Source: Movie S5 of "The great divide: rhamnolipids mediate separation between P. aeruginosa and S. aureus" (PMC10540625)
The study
The authors spot wild-type P. aeruginosa (PA14) at the centre of a soft-agar swarm plate, put other bacteria or test molecules at six satellite positions around it, and film how the swarm and the surfactant it secretes behave near them.

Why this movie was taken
The satellites are 6 µL spots of PQS, a P. aeruginosa quorum-sensing molecule dissolved in DMSO. Printed numbers give mM: 0 (top), then clockwise 0.1, 0.5, 1.0, 2.5, 5.0. Left: IRIS, a label-free method that photographs the reflection of a grid of white squares on the plate, so surface relief, including edges of transparent liquid, becomes visible; the blurred grid is the projected pattern. Right: differential IRIS, the absolute difference between images 30 min apart; bright means changed. One image every 30 min for 18 h after inoculation, 37 °C. Dish 100 mm; satellites on a 5.8 cm diameter circle. No clock or scale bar.

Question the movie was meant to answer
Does PQS affect the surfactant layer and the swarm tendrils near the spots, and does any effect depend on concentration?

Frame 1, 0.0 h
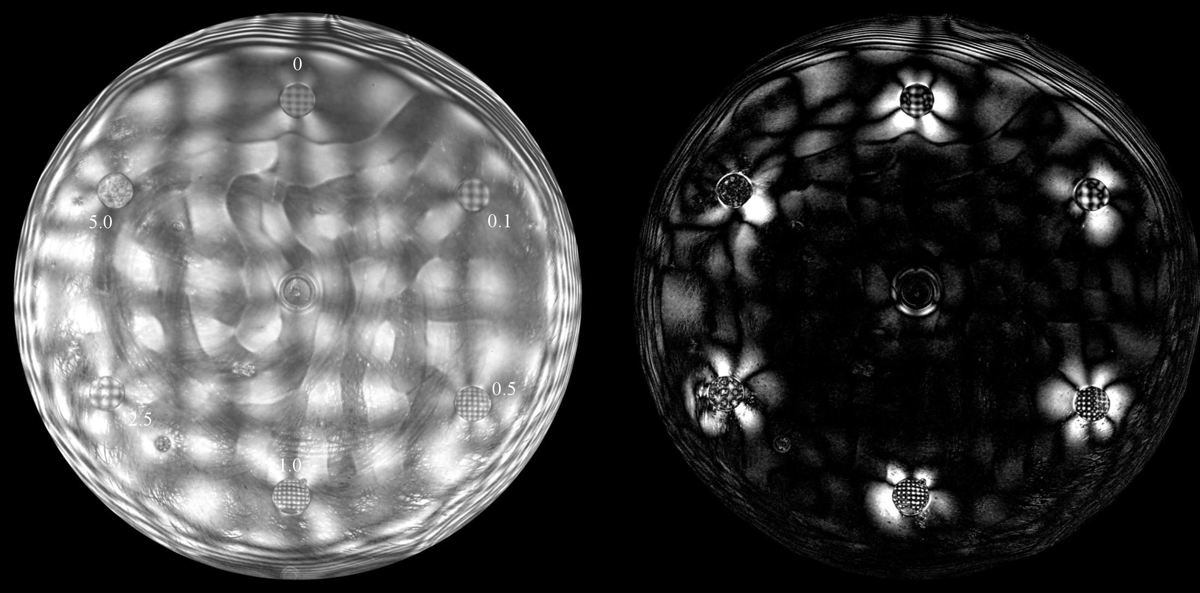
The system is a newly inoculated colony of Pseudomonas aeruginosa PA14 that has not yet begun to swarm. On soft agar, these cells normally multiply first, then at sufficient density the Las and Rhl quorum-sensing circuits switch on rhamnolipid synthesis. Rhamnolipids and their HAA precursors lower surface tension, so a thin, transparent liquid layer spreads ahead of the cells, and flagellated cells follow as branching tendrils. PQS is the third signal in this network: it activates its receptor PqsR, and it is also hydrophobic and binds iron. External PQS could therefore act on the cells through signalling, or physically on the surfactant film. The dose series tests whether either layer responds, and the DMSO-only spot controls for solvent.

At this point the bacteria are confined to the small ringed inoculum at the centre, with no surfactant front or tendrils around it. The strongest changes are petal-like halos around the satellites, including the 0 mM spot, so they do not need PQS; probably the agar is deforming as the drops soak in, with the petals shaped by the projected grid. The 5.0 mM spot looks grainier, perhaps because poorly soluble PQS is precipitating there. Nothing yet reports a bacterial response.

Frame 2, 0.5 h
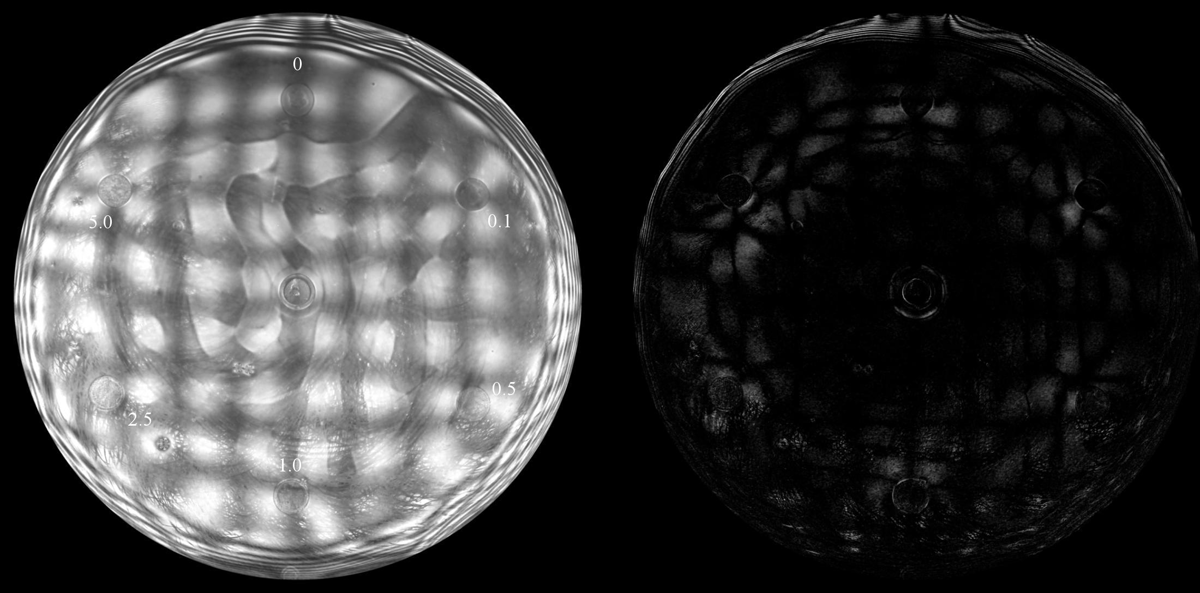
The satellite drops have soaked into the agar, while the PA14 colony shows no sign of swarming. At all six spots, the grid reflected by each liquid cap has gone from the surface image, leaving faint circular footprints. Because the solvent-only spot does the same, this is liquid uptake and gel relaxation, not a PQS effect. The differential view seems to compare each image with the next: its earlier petals match the absorption now completed, and its much weaker halos suggest the agar is settling. PQS has probably begun to enter the gel, but its poor solubility in water should keep much of it near the spots; neither process is visible here.

At the centre, only thin rings at and around the inoculum change, probably from drying or settling at its edge. No surfactant front leaves it, as expected if the cells are still too sparse for strong quorum-induced rhamnolipid synthesis.

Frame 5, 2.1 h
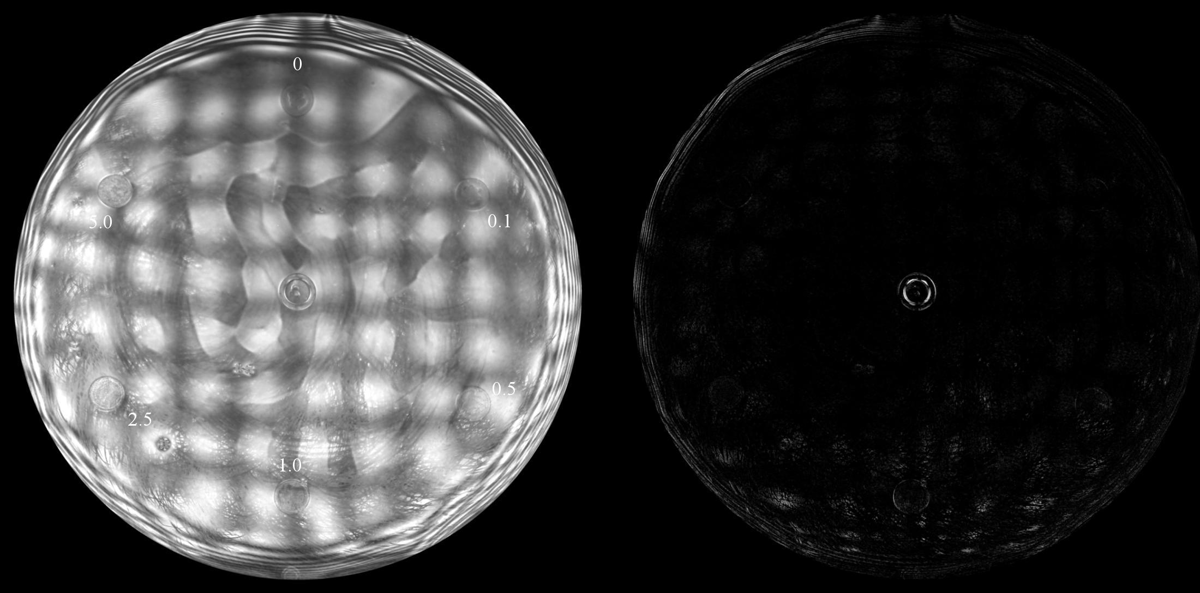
The PA14 inoculum is now the one place where the surface keeps changing strongly, while the rest of the plate comes to rest. The halos around the satellites fade over the first hour of this interval, at the solvent control as well as the PQS spots, which supports agar relaxation after the drops soaked in. At the inoculum, by contrast, the differential ring brightens and persists, and the inner ring becomes more distinct while the outer edge stays put. The earlier reading of drying or settling therefore explains this less well: both should slow, as they did at the satellites. Probably the cells are leaving lag phase and multiplying, perhaps drawing water from the gel, so the colony's relief changes within its original footprint. Residual drying of the denser bacterial drop remains possible.

No surfactant front or tendril has emerged, so PQS has not yet been tested against either. The 5.0 mM footprint stays grainy, consistent with undissolved PQS remaining there.

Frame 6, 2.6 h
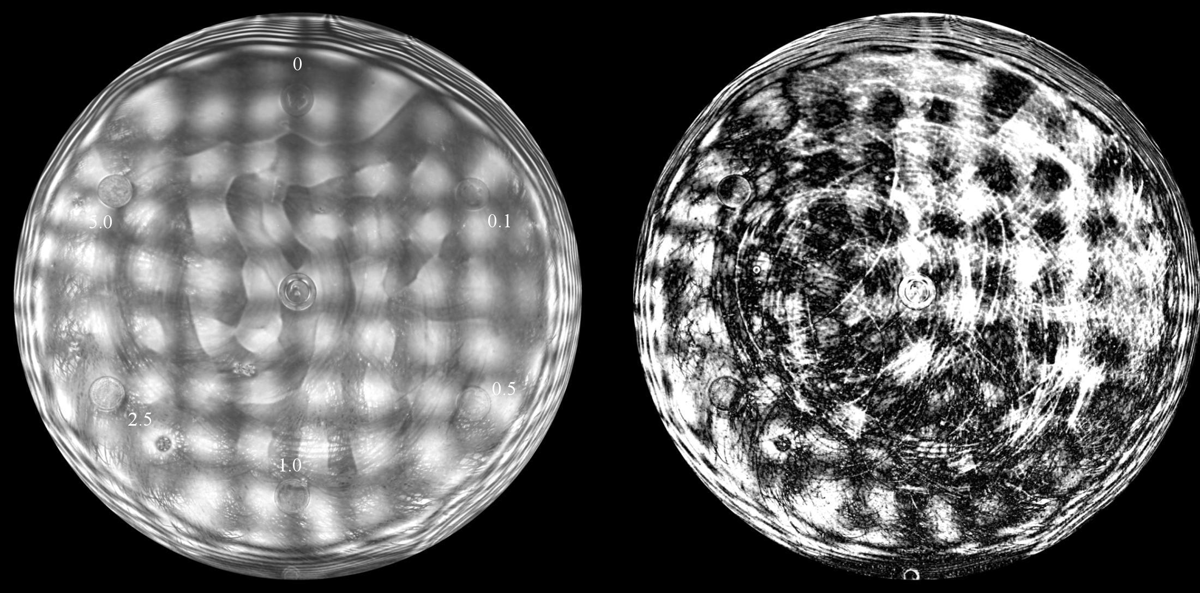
The PA14 colony is still confined to its inoculum, and the sudden plate-wide differential signal is not a swarm or surfactant front. It appears everywhere at once, outlining scratches, the projected grid and the dish rim, whereas a secreted film should spread outward from the colony behind a continuous edge. The surface image itself is unchanged in position and almost unchanged in brightness, and the differential view looks half an hour ahead, so the disturbance belongs to the next exposure. Altered lighting or fogging is the likely cause; a whole-plate change in agar wetness is less likely.

At the centre, the inner ring of the inoculum draws in slightly while its outer boundary holds at about 2.7 mm radius, consistent with continued growth and water movement inside the original footprint; this differential frame cannot measure that, because the plate-wide change swamps it. Rhamnolipid output is probably still too low to wet the surrounding agar. The PQS footprints show no dose-dependent change, and neither film nor tendrils have reached them to be tested.

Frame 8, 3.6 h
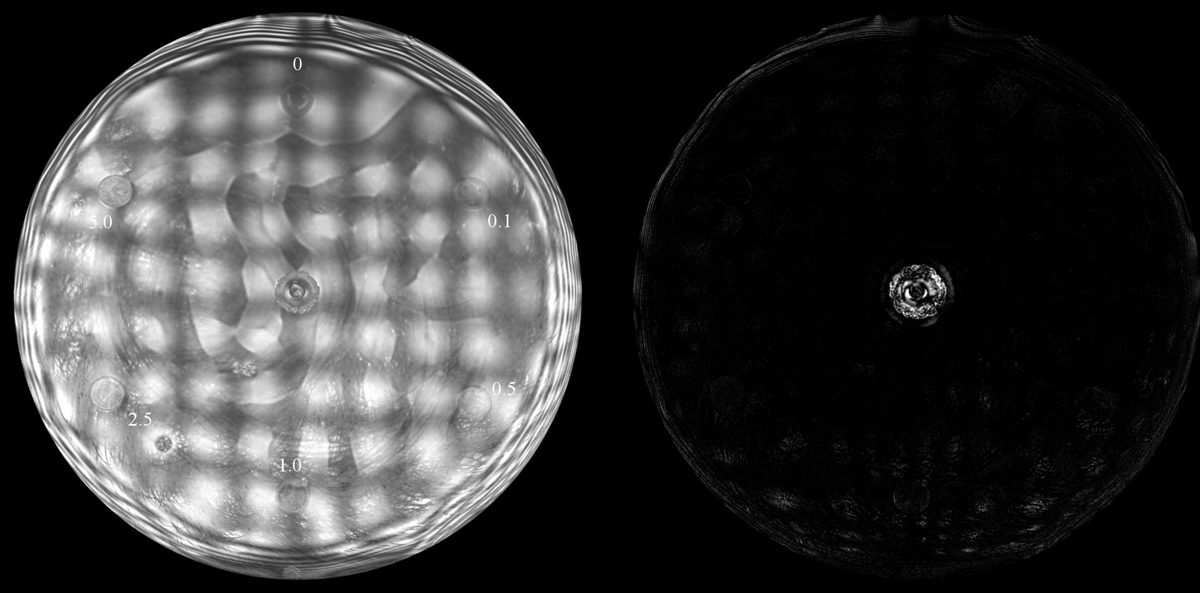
The PA14 colony has begun to spread beyond its inoculum. Its smooth outer ring gives way to a lobed rim about half a millimetre farther out on all sides, and the differential view, which looks half an hour ahead, shows a broad, textured band of change extending almost another millimetre. Probably the cells have multiplied enough to draw up water and release the first wetting agents, HAAs or rhamnolipids, so liquid creeps over the agar and catches unevenly at its edge. Cells may be carried along; this view cannot separate them from the liquid. The faint arcs just outside could be an even thinner film or gel deforming under the advancing edge.

The front moves similarly in every direction and remains over two centimetres from the satellites, which stay quiet at every dose, so the start of spreading shows no PQS bias. No tendrils have formed.

The earlier plate-wide change reversed completely, leaving the plate in place: it was one oddly lit or fogged exposure, not plate movement or lasting wetting.

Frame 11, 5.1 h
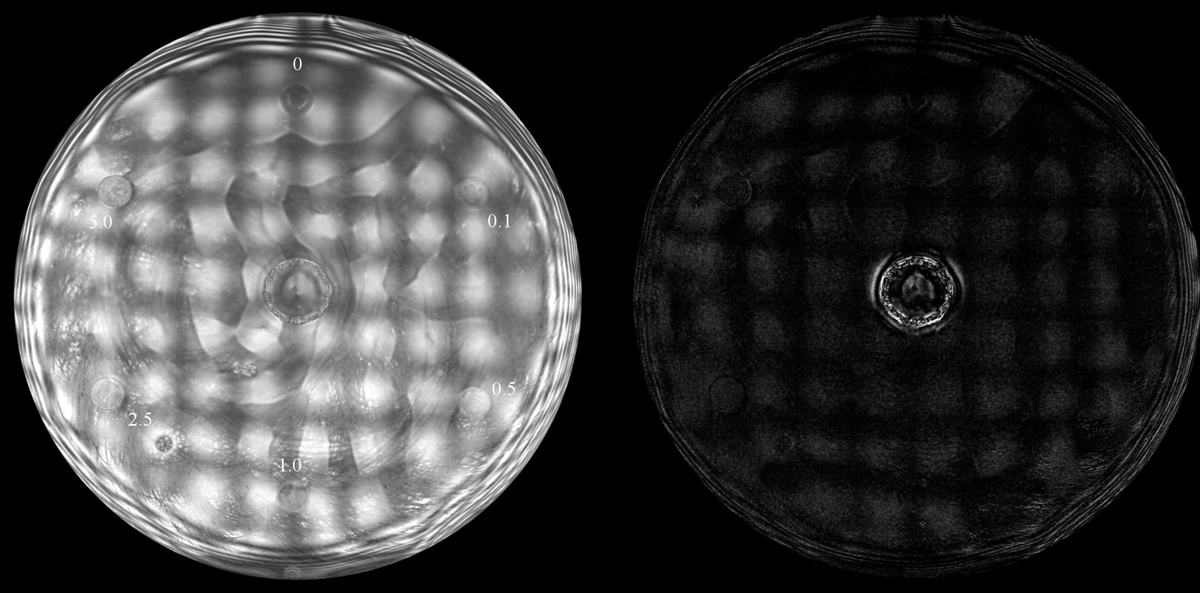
The PA14 colony keeps widening as a nearly round, liquid-rich sheet, its radius growing from about 3 to nearly 5 mm. Spreading slows from almost a millimetre in the first half-hour to about half a millimetre in each of the next two, and the textured band of change narrows toward the rim. The inoculum's inner rings disappear into a smoother centre, as if liquid drawn from the gel and growing cells had filled in its relief. Early spreading is therefore probably driven by growth, osmotic water uptake and modest wetting; strong rhamnolipid release should push a film quickly ahead.

Smooth arcs outside the rim strengthen and move with it. They fit gel bending or swelling beside the wet colony, though a very thin film is still possible because no sharp outer film edge is resolved. No tendrils have formed.

The front remains over two centimetres from every satellite and shows no bias toward or away from any dose. The late plate-wide change follows the grid everywhere, suggesting altered lighting rather than surfactant arrival.

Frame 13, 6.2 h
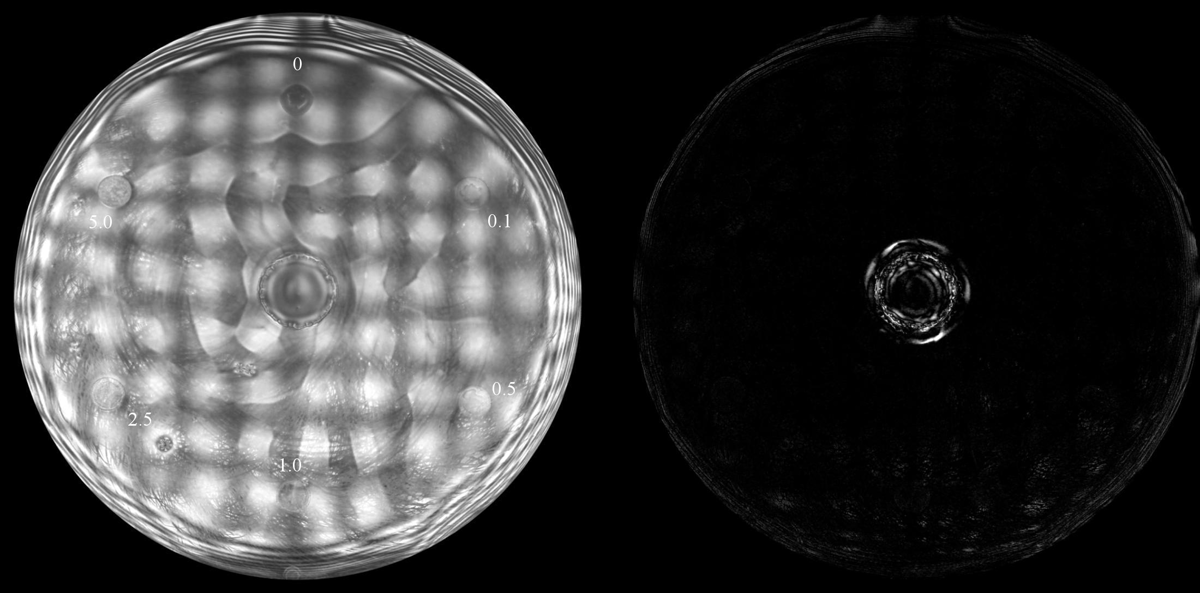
The PA14 colony is probably shifting from slow, growth-driven widening toward surfactant-driven spreading. Its rim advances only about half a millimetre in the hour, from nearly 5 to about 5.4 mm in radius. By the end, though, the differential arcs about 2 mm beyond the rim have brightened into a broken, almost complete ring. The interior, quiet half an hour earlier, now changes in concentric bands as the rim's textured band breaks up. Simultaneous reshaping of centre and surroundings fits falling surface tension: as quorum sensing raises HAA and rhamnolipid output, the liquid dome would flatten and fluid flow outward. The outer ring could thus be the first film leaving the cells, which weakens my earlier preference for gel bending. Swelling gel remains possible, because the surface image shows no sharp film edge there.

No tendrils have formed, and the ring's brighter segments match no PQS dose. With the nearest change still about two centimetres from the satellites, PQS remains untested.

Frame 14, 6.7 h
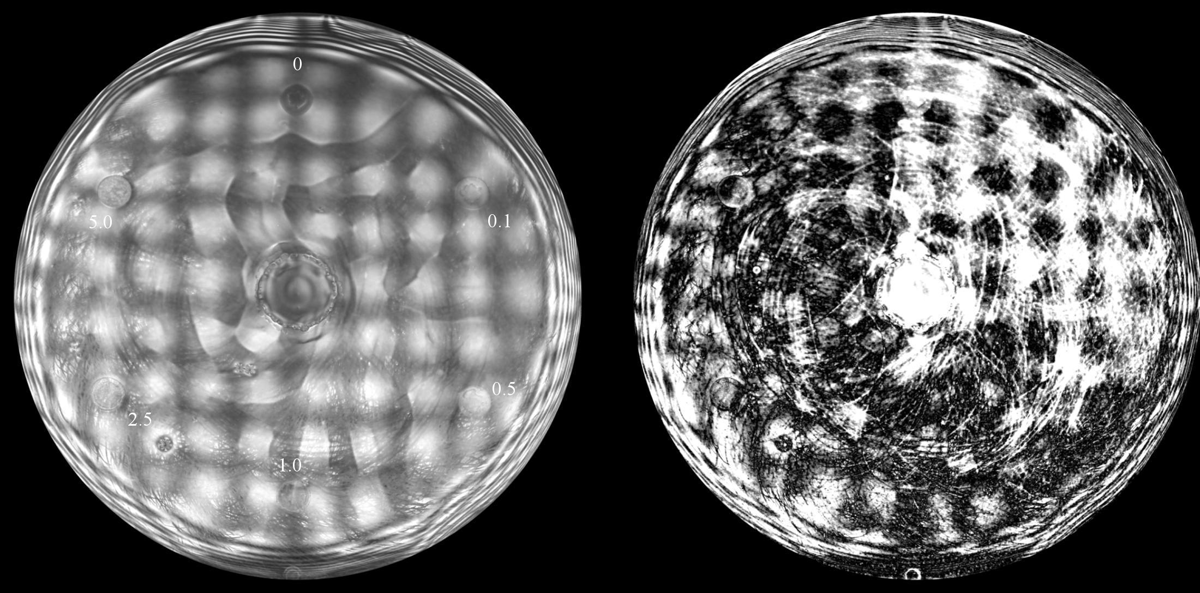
The PA14 colony is now probably releasing its first distinct surfactant film. Its textured rim moves out by only about 0.3 mm, but sharp curved edges appear about 1.5 mm beyond it on two opposite sides, close to where the differential ring had brightened, and a thin fringe gives parts of the rim a double outline. This favours liquid leaving the colony, probably because rising HAA and rhamnolipid output lowers surface tension and lets fluid run over the gel ahead of the cells. The edges are not yet traceable all the way round, so local swelling of the agar could still contribute. The rim's lobes are short and surround the colony; they are not yet tendrils.

The wide curved outlines farther out have been there since inoculation and are relief of the poured gel, not secreted liquid. The plate-wide differential signal is not a surfactant front either: it follows the projected grid, static scratches and dish rim, as in the earlier transient, so a lighting or fogging change is more likely. It saturates the centre and hides how much the colony itself changed. The stronger signal toward the 0.1 mM side therefore cannot be read as a PQS effect. In the surface image, all six satellites keep their footprints, still about two centimetres away.

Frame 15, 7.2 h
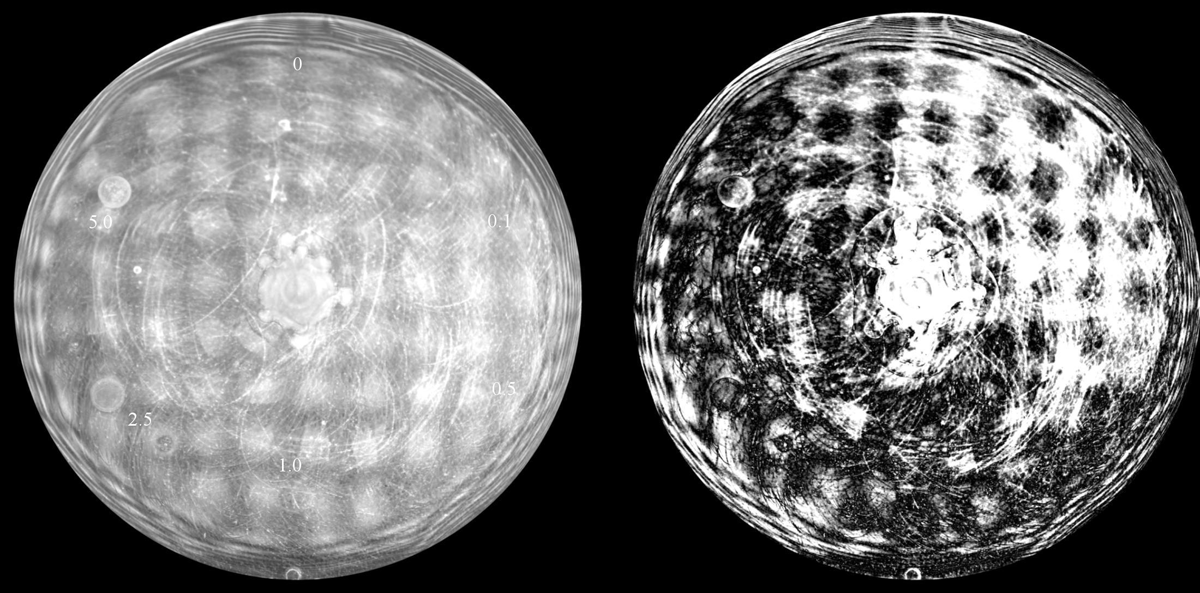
The PA14 colony is beginning to break into fingers. Its scalloped rim has produced several rounded buds, the longest reaching over 2 mm beyond the main body, which itself barely widened. This is the first sign of tendril formation. Probably rhamnolipids and HAAs have thinned and wetted the edge enough for cells and liquid to push out where the rim already bulged, leaving the stretches between behind. The buds point in several directions, matching no PQS dose, and remain nearly two centimetres from the satellites.

The surface reflection is lost plate-wide in this exposure, so the partial film edge that appeared just outside the rim half an hour ago cannot be followed, and whether the buds are pushing behind it or have overtaken it is unknown. The 2.5 and 5.0 mM spots still scatter light as discs while most others fade, consistent with undissolved PQS at high doses.

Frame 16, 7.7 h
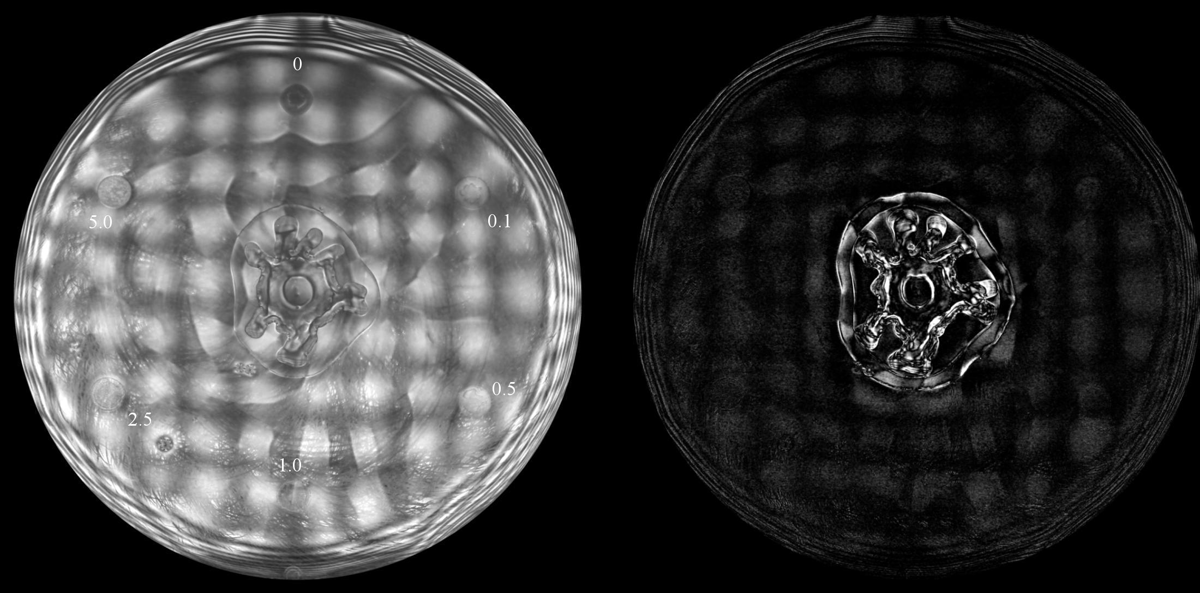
The PA14 colony has become a two-layer swarm: branching cells inside a transparent film that runs ahead of them. With the reflection restored, a sharp, closed film edge encircles the colony at roughly 9 to 13 mm from the centre, and paired outlines in the differential view show it advancing by about 1 to 2 mm. This is the first complete surfactant front, probably HAAs and rhamnolipids spreading liquid over the gel; the partial edges at 6.7 h lay at about 7 mm, so the film has moved out several millimetres in an hour, faster than the round sheet ever did. Inside it, the buds have lengthened by about 2 mm into several blunt, round-tipped arms, while the colony edge between them lags, as if cells and fluid feed the tips. The ring at the old inoculum is also changing, perhaps because liquid drains outward.

The film lags slightly between the 2.5 and 5.0 mM spots, where no arm points, but it is still well over a centimetre from every satellite, so this is not evidence of a PQS effect.

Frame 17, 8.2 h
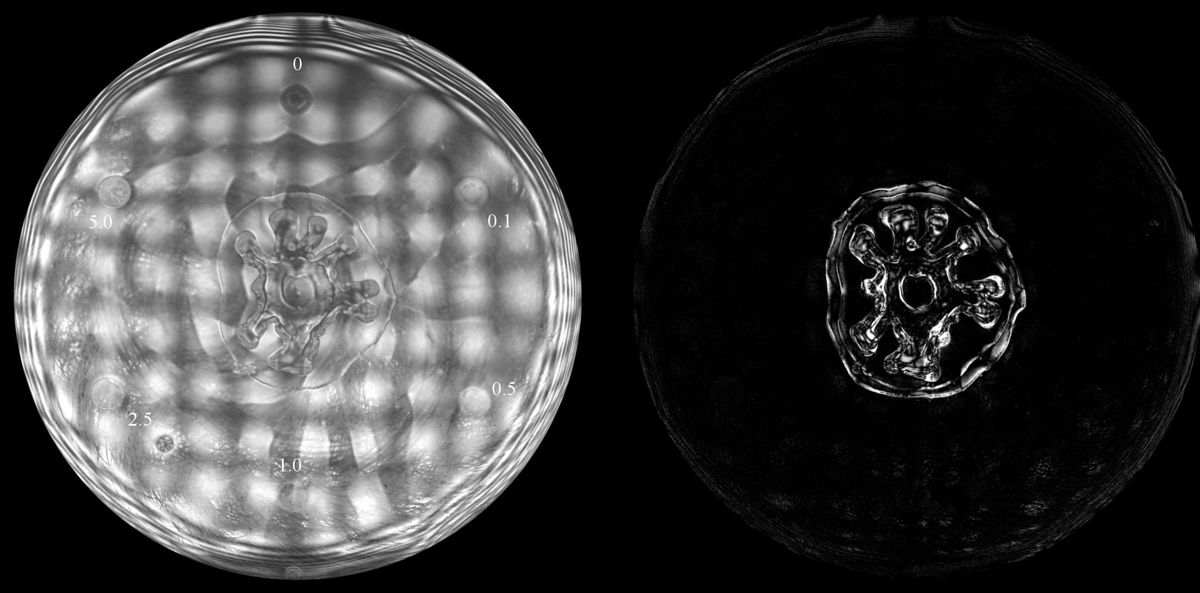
The PA14 swarm now grows in its two-layer form, with a surfactant film leading and the cell-rich tendrils following inside it. The film edge moves outward by about 1.5 mm on most sides and somewhat less on the 1.0 mM side, a pace like the previous half-hour's, so the cells are probably still secreting rhamnolipids and HAAs. No tendril crosses the film edge.

The arms advance unevenly, and the shorter oblique ones gain most. Their necks stay narrow while their tips swell, and some tips broaden into two lobes, as expected if cells and liquid collect at the ends and then split. Small side bulges on the edges between arms may be new branches.

The side facing 2.5 and 5.0 mM now advances as far as the opposite side, so the slight lag I noted is not a PQS effect. A small bump in the film toward 5.0 mM is probably uneven gel wetting; the film is still more than a centimetre from the spots.

